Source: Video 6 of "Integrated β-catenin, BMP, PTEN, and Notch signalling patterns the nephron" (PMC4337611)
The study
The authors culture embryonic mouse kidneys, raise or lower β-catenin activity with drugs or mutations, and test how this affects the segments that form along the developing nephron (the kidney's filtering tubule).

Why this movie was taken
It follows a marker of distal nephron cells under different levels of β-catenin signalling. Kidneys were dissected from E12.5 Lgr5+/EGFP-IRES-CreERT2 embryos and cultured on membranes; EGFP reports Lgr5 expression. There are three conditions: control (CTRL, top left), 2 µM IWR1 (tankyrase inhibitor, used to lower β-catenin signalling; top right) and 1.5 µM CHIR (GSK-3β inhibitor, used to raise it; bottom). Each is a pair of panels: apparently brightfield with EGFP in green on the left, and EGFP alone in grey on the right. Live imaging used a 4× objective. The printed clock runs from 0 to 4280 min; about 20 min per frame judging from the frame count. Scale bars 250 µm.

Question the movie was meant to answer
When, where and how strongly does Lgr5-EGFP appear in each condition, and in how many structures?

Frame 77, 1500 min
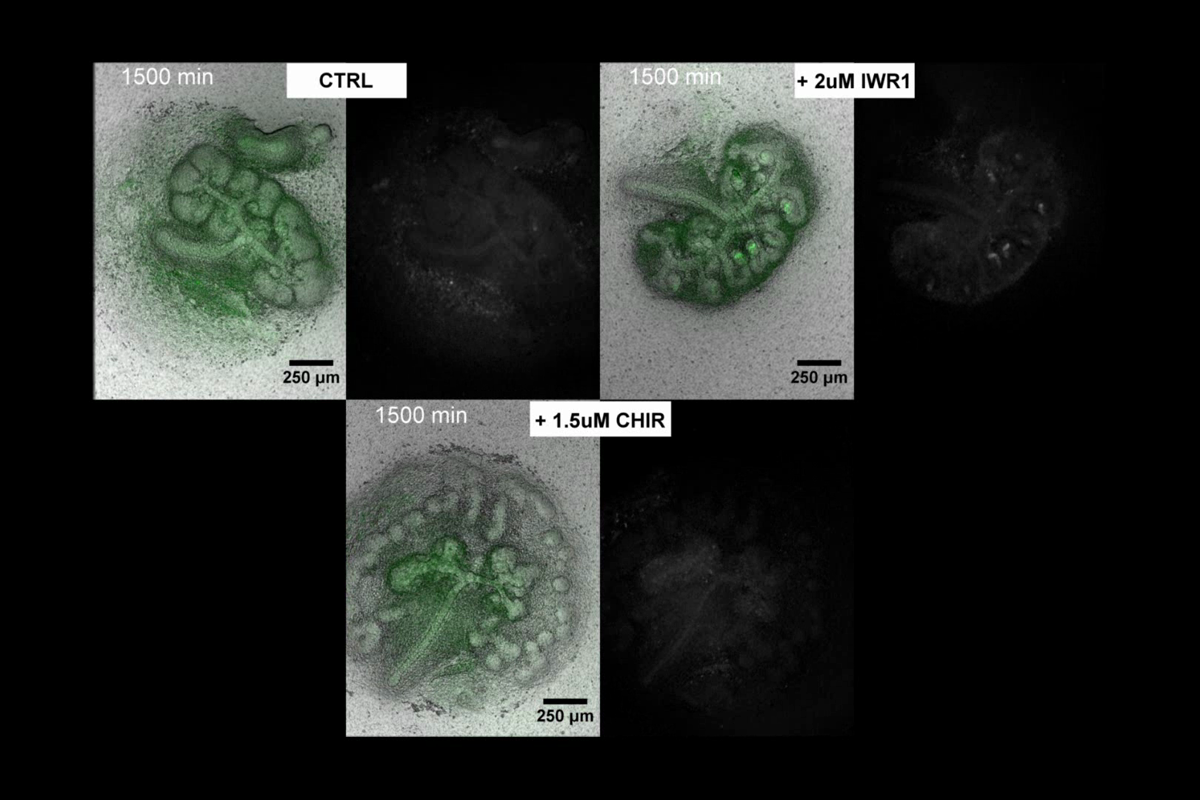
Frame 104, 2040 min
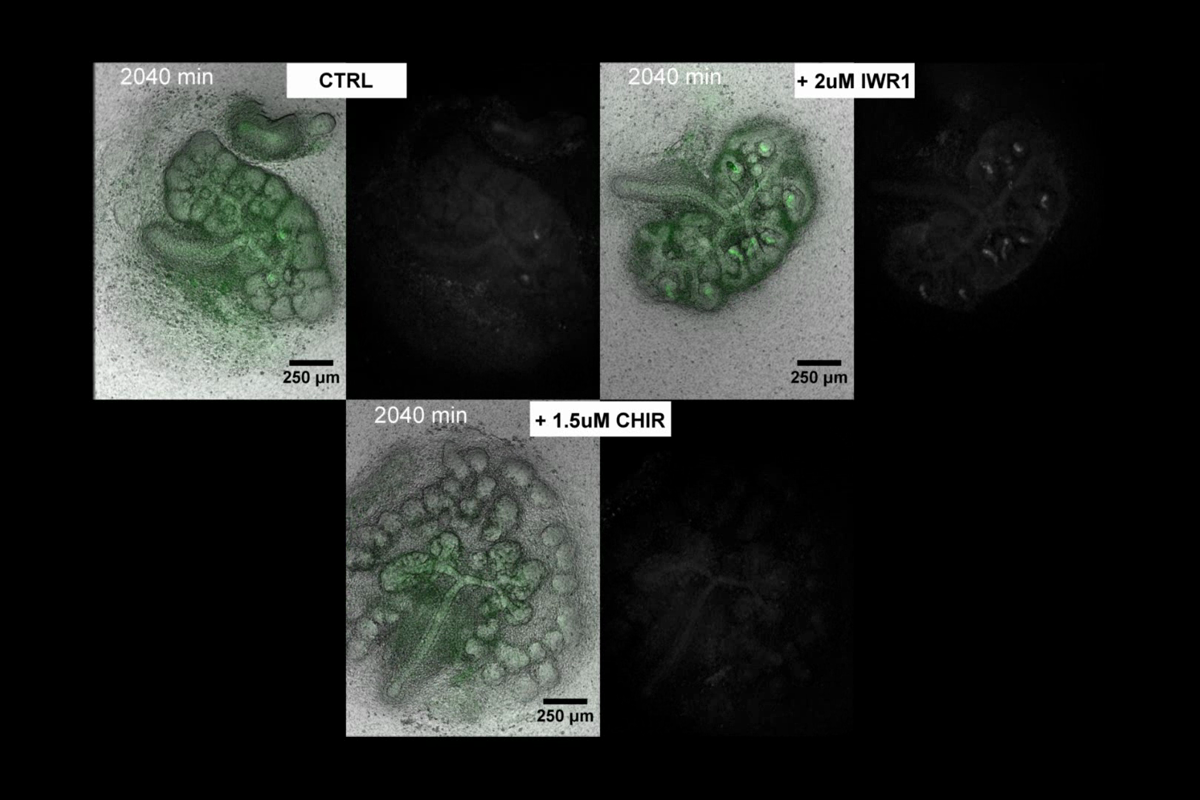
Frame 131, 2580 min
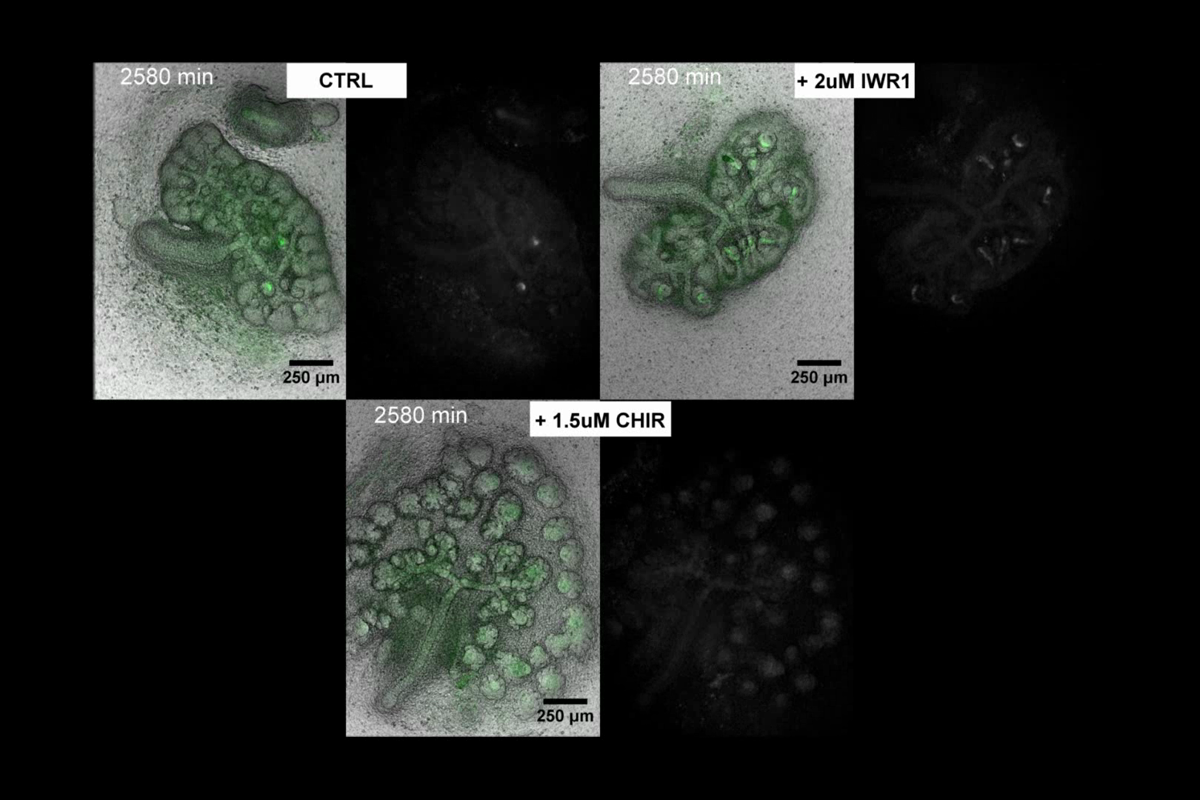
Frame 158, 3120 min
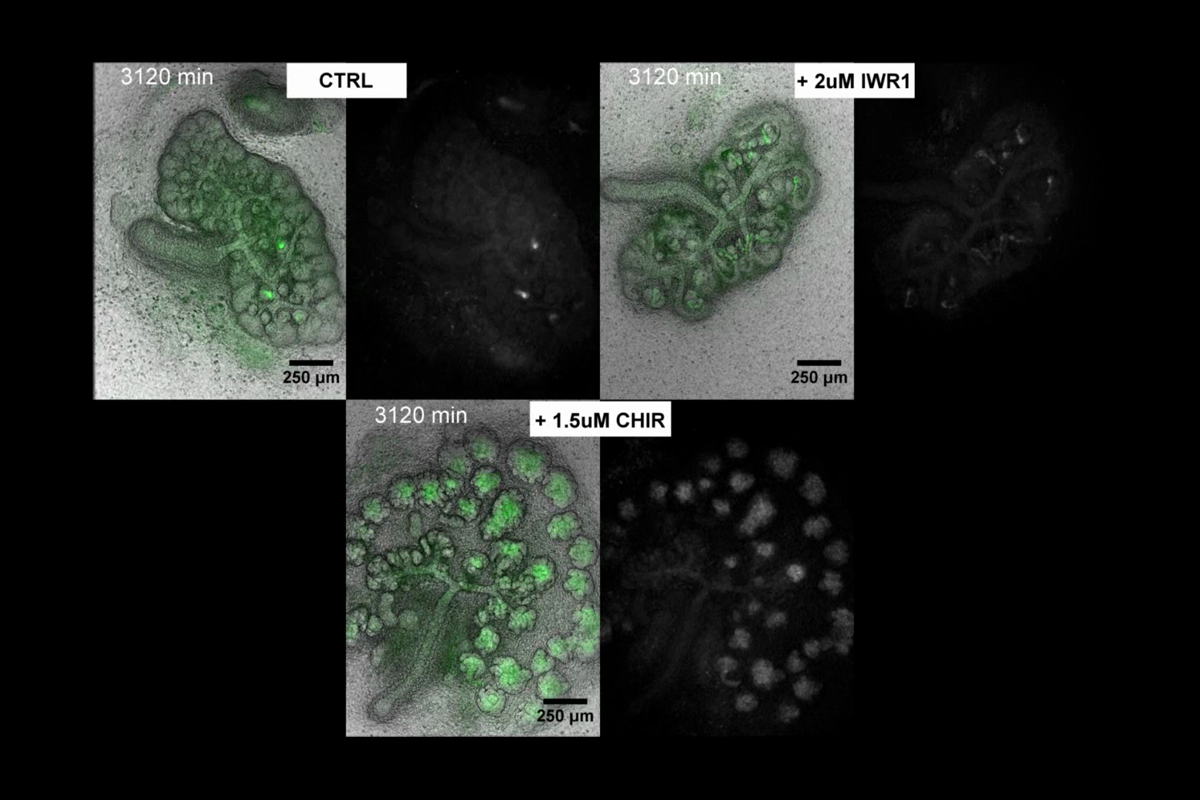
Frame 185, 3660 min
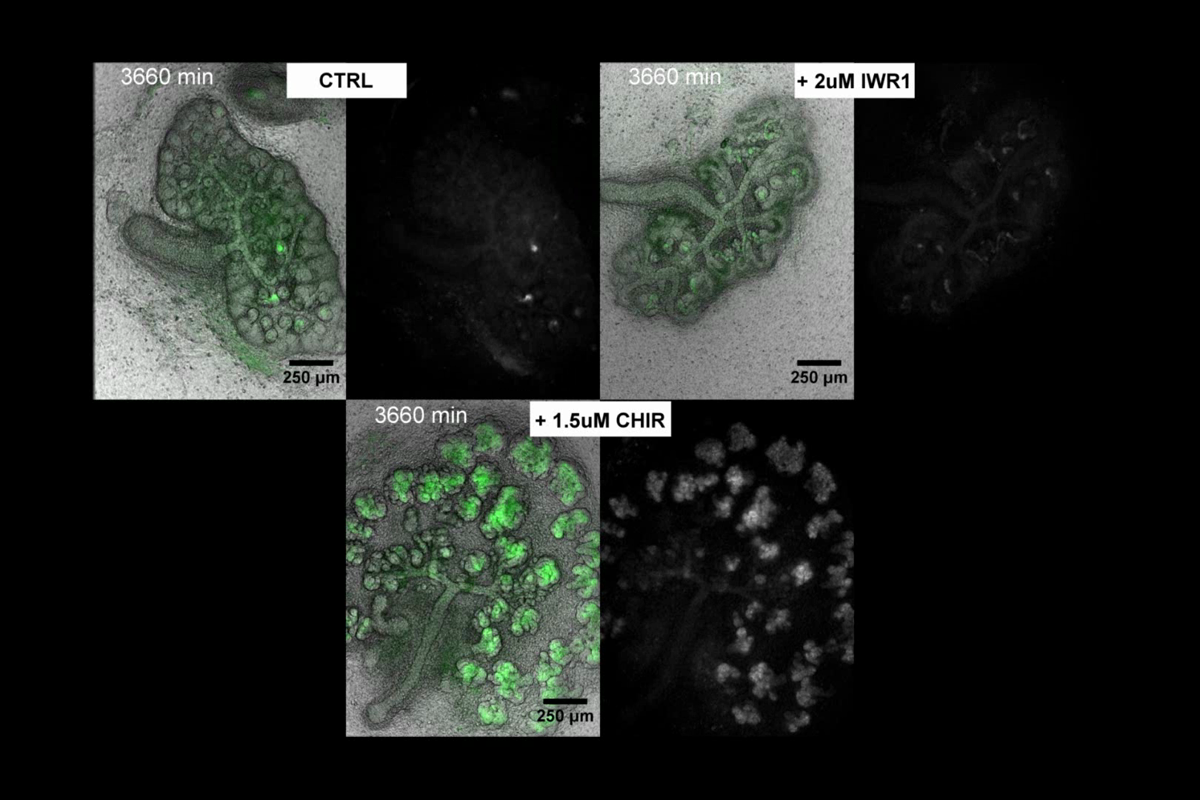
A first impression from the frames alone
EGFP starts on the bud-facing side and then spreads through the body. Seen, as recorded in the notes: several bodies begin with a small bud-facing patch, keep a dark outer part, and later fill. Inference: positional information survives uniform GSK-3β inhibition at onset, then is overridden. This may be a bud-derived or tissue-scale signal adding to the drug, or an older inner side. The spread could be recruitment of new cells or growth of labelled cells.

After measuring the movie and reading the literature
Some peripheral nephron clusters light up inner-side first
In one drug-treated mouse kidney, 5 of 22 measured nephron-forming clusters, all near the outer rim, clearly switched on a distal-cell marker first in the half facing the kidney's centre and later in the outer half, but across all 22 clusters the direction was no better than chance.

The tests this claim needs, depth-resolved imaging and cell tracking, cannot be run on this movie, and the orientation test came out against it. Over 22 measured bodies, onset points within 45 degrees of the bud centre in 6 (chance 5.5) and of the nearest tip in 3. That meets, in one kidney, one of the reader's own refuters.

What was seen is narrower. In 5 of 22 bodies (r3-r6 in the right-hand arc and r9), chosen after viewing, the first rise in EGFP is about three to ten times larger in the inner half and the later rise is larger in the outer half. The lit fraction of body depth grows from 0.38-0.50 to 0.55-0.70. Four of 11 rim bodies start outer-biased, and a sixth profiled body, r1, does not spread.

Three measurements weaken even this. The rim bodies are inner-biased before onset (11/11 at frame 97), and over the rim the onset is less biased than that baseline (p=0.014). The late outward shift also occurs in 7 of 11 non-rim bodies, so it is not special to inner-first bodies, and fixed-size ellipses may exaggerate it. Reference tissue brightens 10-18% between frames 107 and 117, though little between the averaged windows used.

Kymographs and zooms show an inner bright zone from about frames 70-85, with the outer part smooth at first and lobed later; EGFP follows that order. My preferred reading, untested, is that the inner cells assemble or mature first (about 42%). Against it, r9 does not widen after onset and r6 barely does, yet both fill. Greater inner thickness in a 4x image is almost as likely (about 38%). A bud signal (about 10%) is not supported. Interior bodies show no bud preference, but their distances to tips overlap those of rim bodies, so distance was not cleanly tested. Recruitment versus growth of labelled cells is undecided.

The nearest paper is the source. Fig. 3A shows distal Lgr5 beside a medial domain in CHIR nephrons, and the stills in 3B skip onset; its text describes a beta-catenin reporter spreading distal-to-proximal. The passages and figures I opened (Fig. 3, its supplement, Fig. 2-supplements 2 and 3, primer file) do not describe inner-first onset. PMC6828815 does not either in the passages read. Fig. 4 was not opened.

No second CHIR Lgr5 movie exists; other reporters in Videos 3, 4 and 8 showed no obvious counterpart. One kidney, hand outlines and published contrast limit everything here. A minority pattern is real in the pixels; its cause is untested, and interest is low.

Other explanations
(1) Thickness or depth in 4x widefield (about 38%). For: inner side brighter in brightfield and in green before onset (r4 6.1/0.6, r6 8.1/0.9); baseline versus onset index is r3 1.07/0.72, r4 0.81/0.51, r5 0.80/0.82, r6 0.80/0.57, r9 0.51/0.58, so onset is less inner-biased than baseline in 3 of 5 and only slightly more in 2. Against: the outer half must thicken later; the same baseline bias exists in rim bodies that start outer-biased (r2, r8, r10, r11). (2) Bud-derived or tissue-scale signal (about 10%). For: r3-r6 are adjacent and face inward. Against: 6/22 toward bud centre, 3/22 toward nearest tip; interior bodies show no preference, though their tip distances (147-408 um) overlap those of the rim (177-526 um), so this is not a clean distance test. (3) Residual distal-medial polarity of each nephron with orientation by chance or packing (about 10%): Fig. 3A shows distal Lgr5 beside a Jag1 medial domain in CHIR nephrons; whole-set orientation at chance fits. Display gain or panel shift as sole cause: disfavoured, not excluded as a contributor.

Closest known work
PMC4337611 (opened, passages and figures) is nearest: distal Lgr5 beside a medial domain within CHIR nephrons, and a beta-catenin reporter spreading distal-to-proximal in time-lapse. What is left as new is only the inner-first onset in 5 of 22 CHIR bodies. PMC6828815 (opened, passages): genetic stabilised beta-catenin blocks proper nephron segments; fixed tissue, no Lgr5 onset in the passages read. PMC11463967 (not opened, abstract): Wnt activation causes progenitor aggregation before MET. PMC7924951 (not opened, abstract): CHIR dose in progenitor culture. Gradual recruitment of progenitors into nephrons is remembered but my search did not retrieve it; a lead only.

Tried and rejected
Raw centroid offset made 11/11 rim bodies look bud-facing, but the offset precedes onset; replaced by baseline-subtracted increments. Nearest-tip direction: 3/22 within 45 degrees, worse than bud centre. Display gain and panel shift as sole cause. A script failed (KeyError) and was rerun. Videos 3, 4, 8 contours: no obvious inner bias, not counted as a measured negative. Videos 5 and 9 viewed only. The C-shaped body at far right was not measured; r11 tracks poorly late.

